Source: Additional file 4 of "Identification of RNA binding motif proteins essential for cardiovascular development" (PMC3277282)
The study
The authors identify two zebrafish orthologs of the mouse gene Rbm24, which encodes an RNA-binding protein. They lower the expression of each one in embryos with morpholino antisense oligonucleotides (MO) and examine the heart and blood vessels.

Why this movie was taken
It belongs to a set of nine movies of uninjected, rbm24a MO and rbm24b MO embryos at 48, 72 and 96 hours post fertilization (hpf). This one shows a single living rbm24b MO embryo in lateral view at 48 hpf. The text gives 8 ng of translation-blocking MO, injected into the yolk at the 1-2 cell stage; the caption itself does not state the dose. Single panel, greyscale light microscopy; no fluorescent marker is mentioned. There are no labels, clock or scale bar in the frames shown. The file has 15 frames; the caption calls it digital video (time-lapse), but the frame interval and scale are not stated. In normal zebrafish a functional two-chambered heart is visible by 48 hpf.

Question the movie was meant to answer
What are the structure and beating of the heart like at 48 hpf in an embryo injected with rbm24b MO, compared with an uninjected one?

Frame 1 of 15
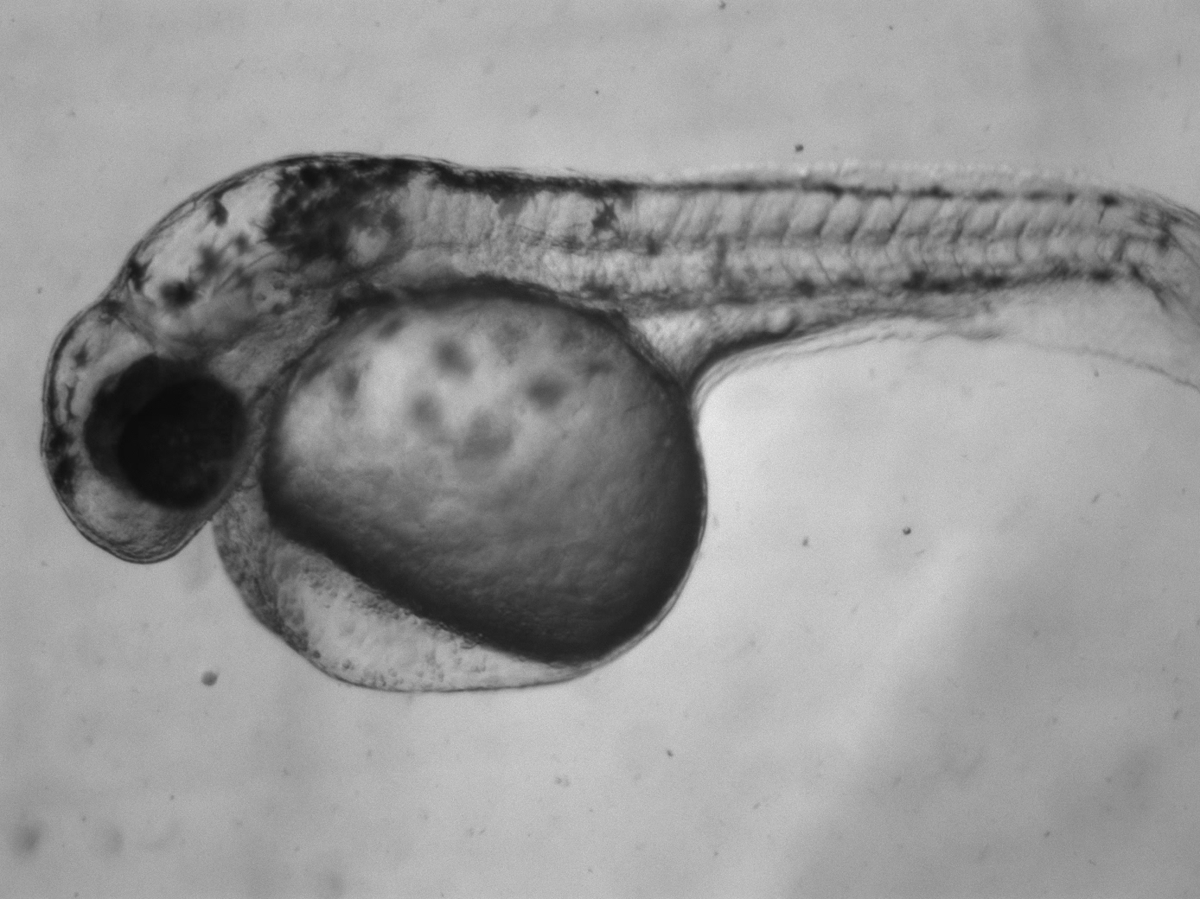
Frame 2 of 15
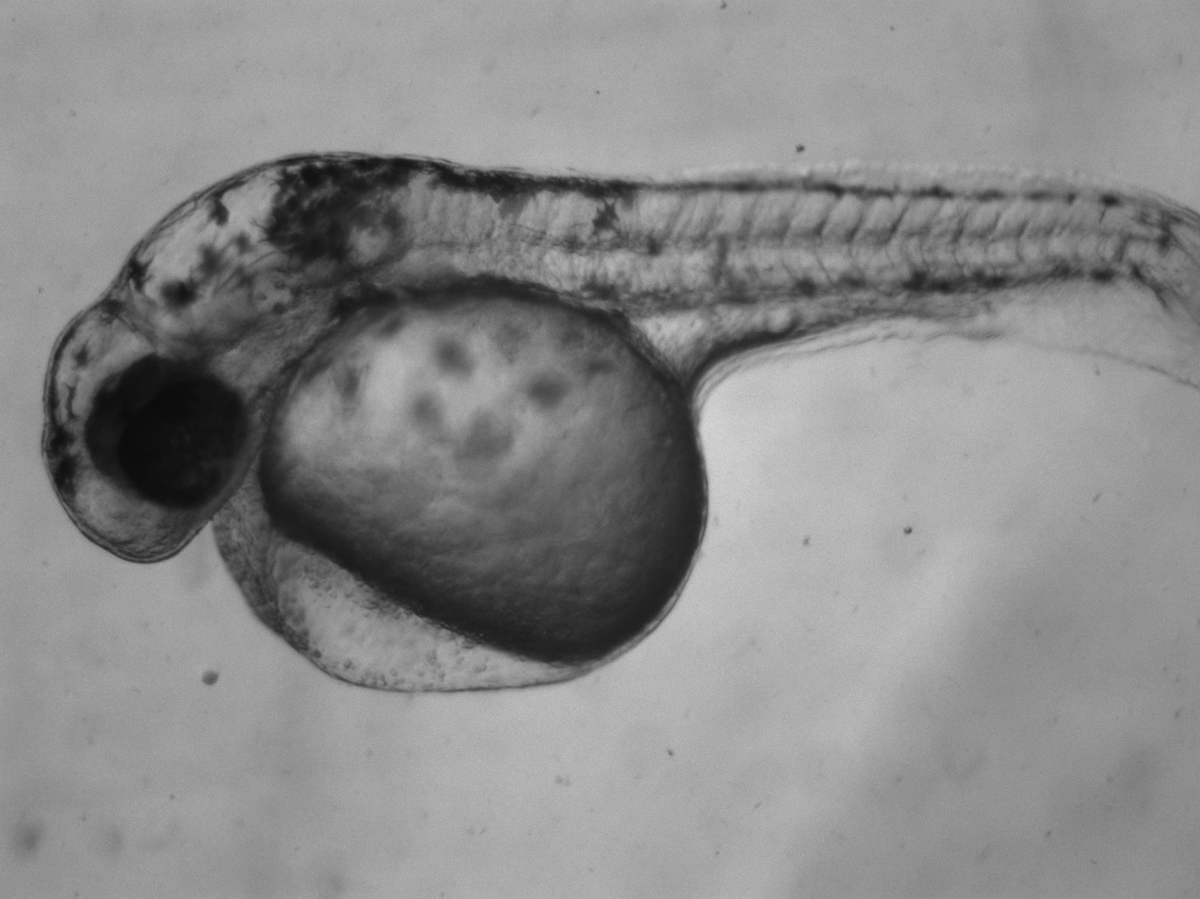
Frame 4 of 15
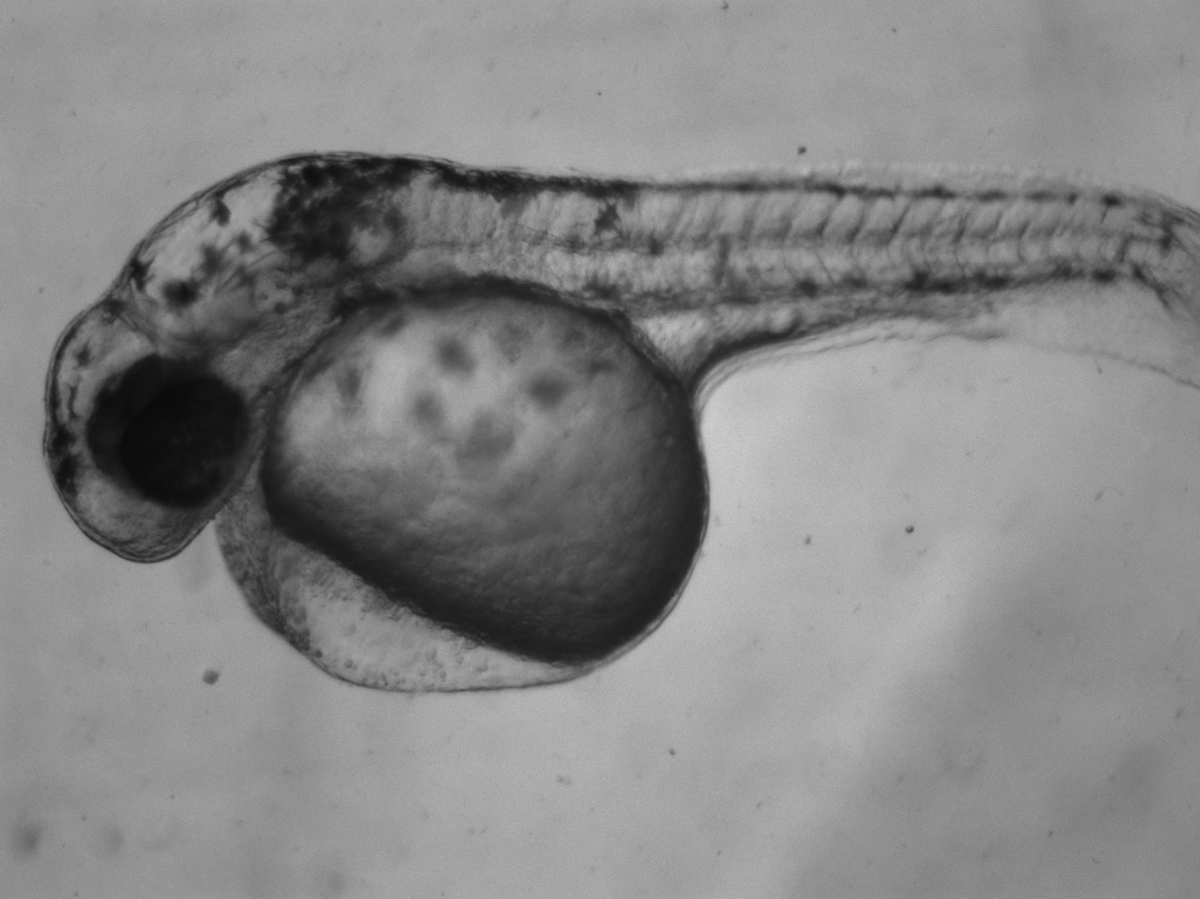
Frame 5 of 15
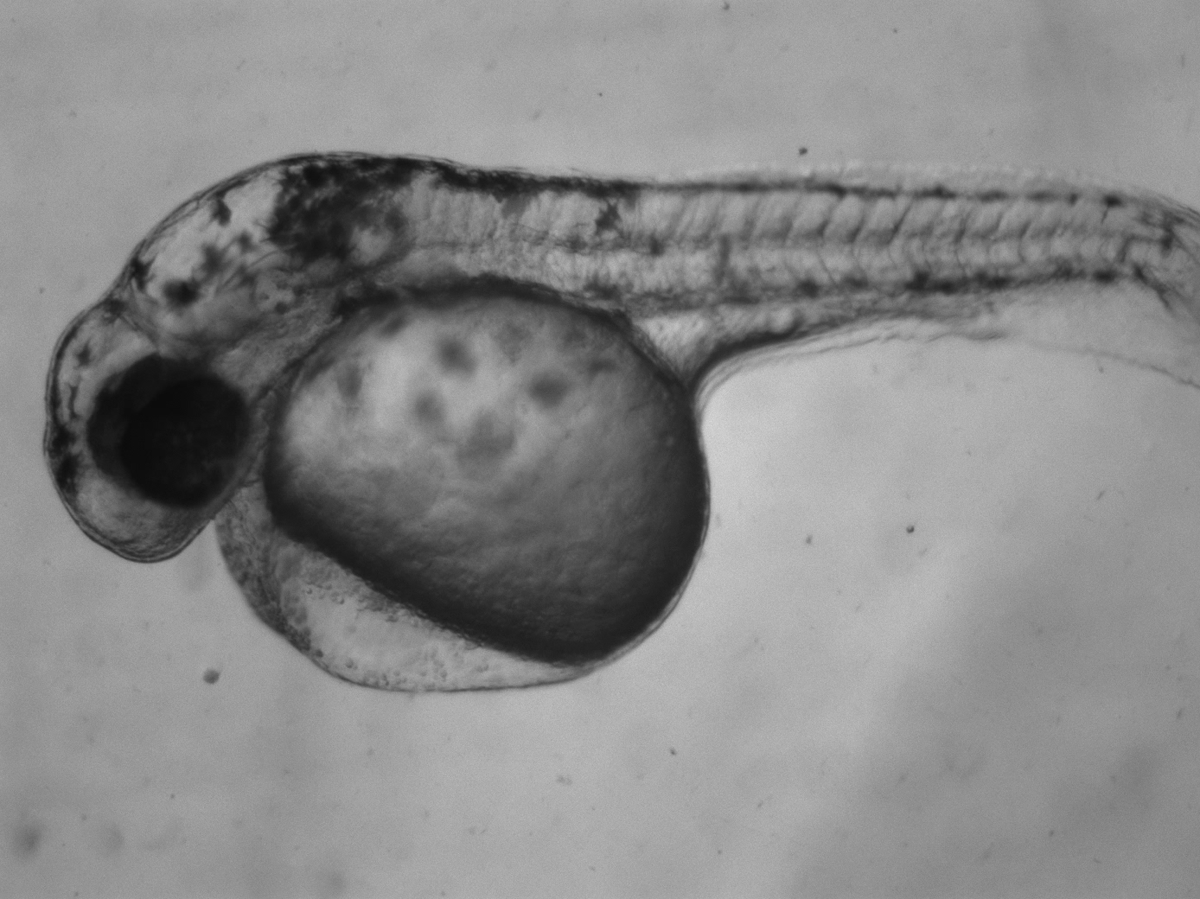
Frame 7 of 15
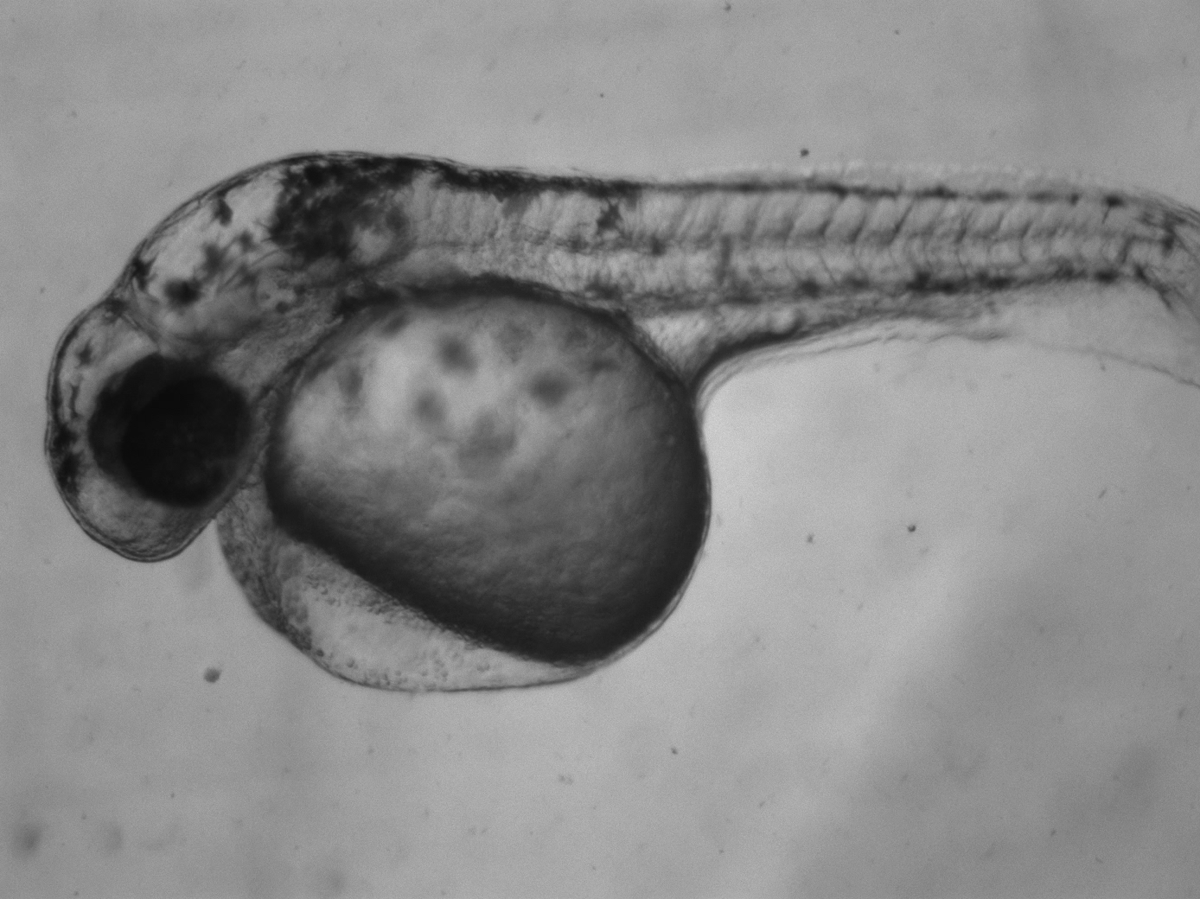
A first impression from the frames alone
Venous return is stop-and-go, locked to the chamber wall. Seen: the granules keep nearly the same pattern within some frame pairs (1-2, 3-4, 5-6, 7-8, 12-13) and are rearranged between others, in step with the chamber edge. Yolk melanophores keep their spacing, so the embryo is not being shaken. Inference: blood nearly halts for part of each cycle. This could be ordinary pulsatile inflow, weak suction by a poorly filling atrium, or blood pushed back through an incompetent inflow and then drawn in again. Net flow and to-and-fro rocking cannot be told apart here. If rocking dominates, the knockdown heart could be moving its wall without transporting much blood.

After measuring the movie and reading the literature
Blood over yolk creeps forward in heartbeat steps
In one rbm24b-knockdown fish embryo, cells that look like blood in front of the yolk nearly stop and then shift a few pixels towards the heart about once every two frames, with at most a small recoil; whether this differs from a normal embryo could not be shown.

Blood returning to a young fish heart passes over the yolk. In this single rbm24b-knockdown embryo at 48 hpf, a band of granules in front of the yolk behaves like such blood, although nothing labels it (inference).

Three limits come first. No usable comparison with a normal embryo was obtained: the uninjected 48 hpf movie has no significant rhythm in its blood pool and, with the safest background, moves only 0-1 px per pair. Motion within one frame interval is invisible. And only the rhythm, not a fixed phase, links flow to the heart wall.

The stop-and-go motion itself is real. Granule texture is nearly unchanged in 6 of 14 frame pairs (correlation 0.80-0.83), including all five the reader named, changed in 6 (0.52-0.57), and intermediate in 2 where the beat slips. The trunk does not alternate. The best period is about 1.8 frames, far better than shuffled data. Embryo drift and floating debris do not share this rhythm, so uneven camera timing is not the cause. The patch between eye and yolk repeats every 1.9 frames (p 0.01), the same within the resolution of 15 frames; a lower chamber patch is not significant, and trunk and yolk show nothing.

The reader could not separate forward flow from rocking. Full rocking is rejected at this frame rate: moving pairs go heartward in 6 of 6 cases in the right part and 5 of 6 in the left, the last being unmatched. Similarity falls steadily with lag, while rocking planted in the same band recovered to about 0.95 and changed sign. Mean-subtracted tracking alone would have misled me. But some give-back exists: in the right part, 5 of 6 still pairs shift 0.3-0.9 px away from the heart, and none of 6 in the left part. Tethered cells pulled by the wall could explain this, as the lower margin also steps.

The best explanation is ordinary heartbeat-pulsed inflow. Pulsed flow is published for normal embryos (PMC2664803), and reversing flow within the heart at this age is normal (PMC2773122). The source reports slower beating, reduced circulation and missing veins at this stage, any of which could weaken return; none was tested here. The paper's figures that I viewed do not measure inflow. A weak-inflow reading for rbm24b needs fast imaging of several morphants and controls.

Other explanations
1. Full rocking with little net transport: about 5%. No lag recovery, no sign reversal in matched moving pairs; planted full rocking is detected. 
2. Forward step plus partial recoil, or brief backflow inside a frame interval: about 30%, compatible with the main reading and not excluded. For: 0.3-0.9 px opposite shifts in 5 of 6 still pairs, right band; reversing flow between atrium and ventricle is normal at this age (PMC2773122). Against: 0 of 6 in the left band. 
3. Weak suction by a poorly filling atrium: not testable; needs faster imaging of atrium and inflow together. 
4. Altered venous route: figure 5 says only the DA and CV are visible in 48 hpf rbm24b morphants; this could lower return, not tested here. 
5. Wall tugging of tethered cells: about 15% as main cause in the right band. The lower margin also steps (4 of 6 and 6 of 6 moving pairs, 1-2 px) and recoils; but the main band's texture is renewed. 
6. Uneven timing, repeated frames or stage motion: under 3%.

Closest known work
Nearest: PMC2664803 (opened, passages): in control zebrafish embryos flow 'is pulsatile, with a rhythm of fast and slow movement' (example at 52 hpf). Same: blood-cell motion at the heartbeat rhythm. Differs: caudal vessels, not yolk inflow; no rbm24. Left as new: only this site in one rbm24b morphant.
PMC2773122 (opened, passages): reversing flow most pronounced at the atrioventricular canal on days 2-3, retrograde fraction about 35% in controls. Differs: inside the heart, fast imaging.
PMC3277282 (source): reduced circulation, slow rate; no inflow measurement.
PMC4149414 (opened, passages): rbm24a/b in somites; no blood-flow measurement in the passages returned.
PMC5946799 (not opened): heart flow mapping at about 3 days.

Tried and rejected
Uneven frame timing: rejected by drift of embryo and debris. Full rocking: rejected at frame resolution. My first rocking control was misread as one-way by mean-subtracted tracking, so unsubtracted and distant-background results carry the direction claim. 
Failed or contrary: edge position fit; lower chamber patch not significant (p 0.07); S2 period not significant; larger S2 steps in a check (4-12 px, r 0.16-0.41, two of 14 rightward) were not reproduced with distant background (0-1 px), so I withdraw them; left-band lag-2 matches were poor and 4 of 13 pointed away from the heart (r 0.20-0.24); S7 heart and S5 vessels unmatched. S10 only as a variability map.

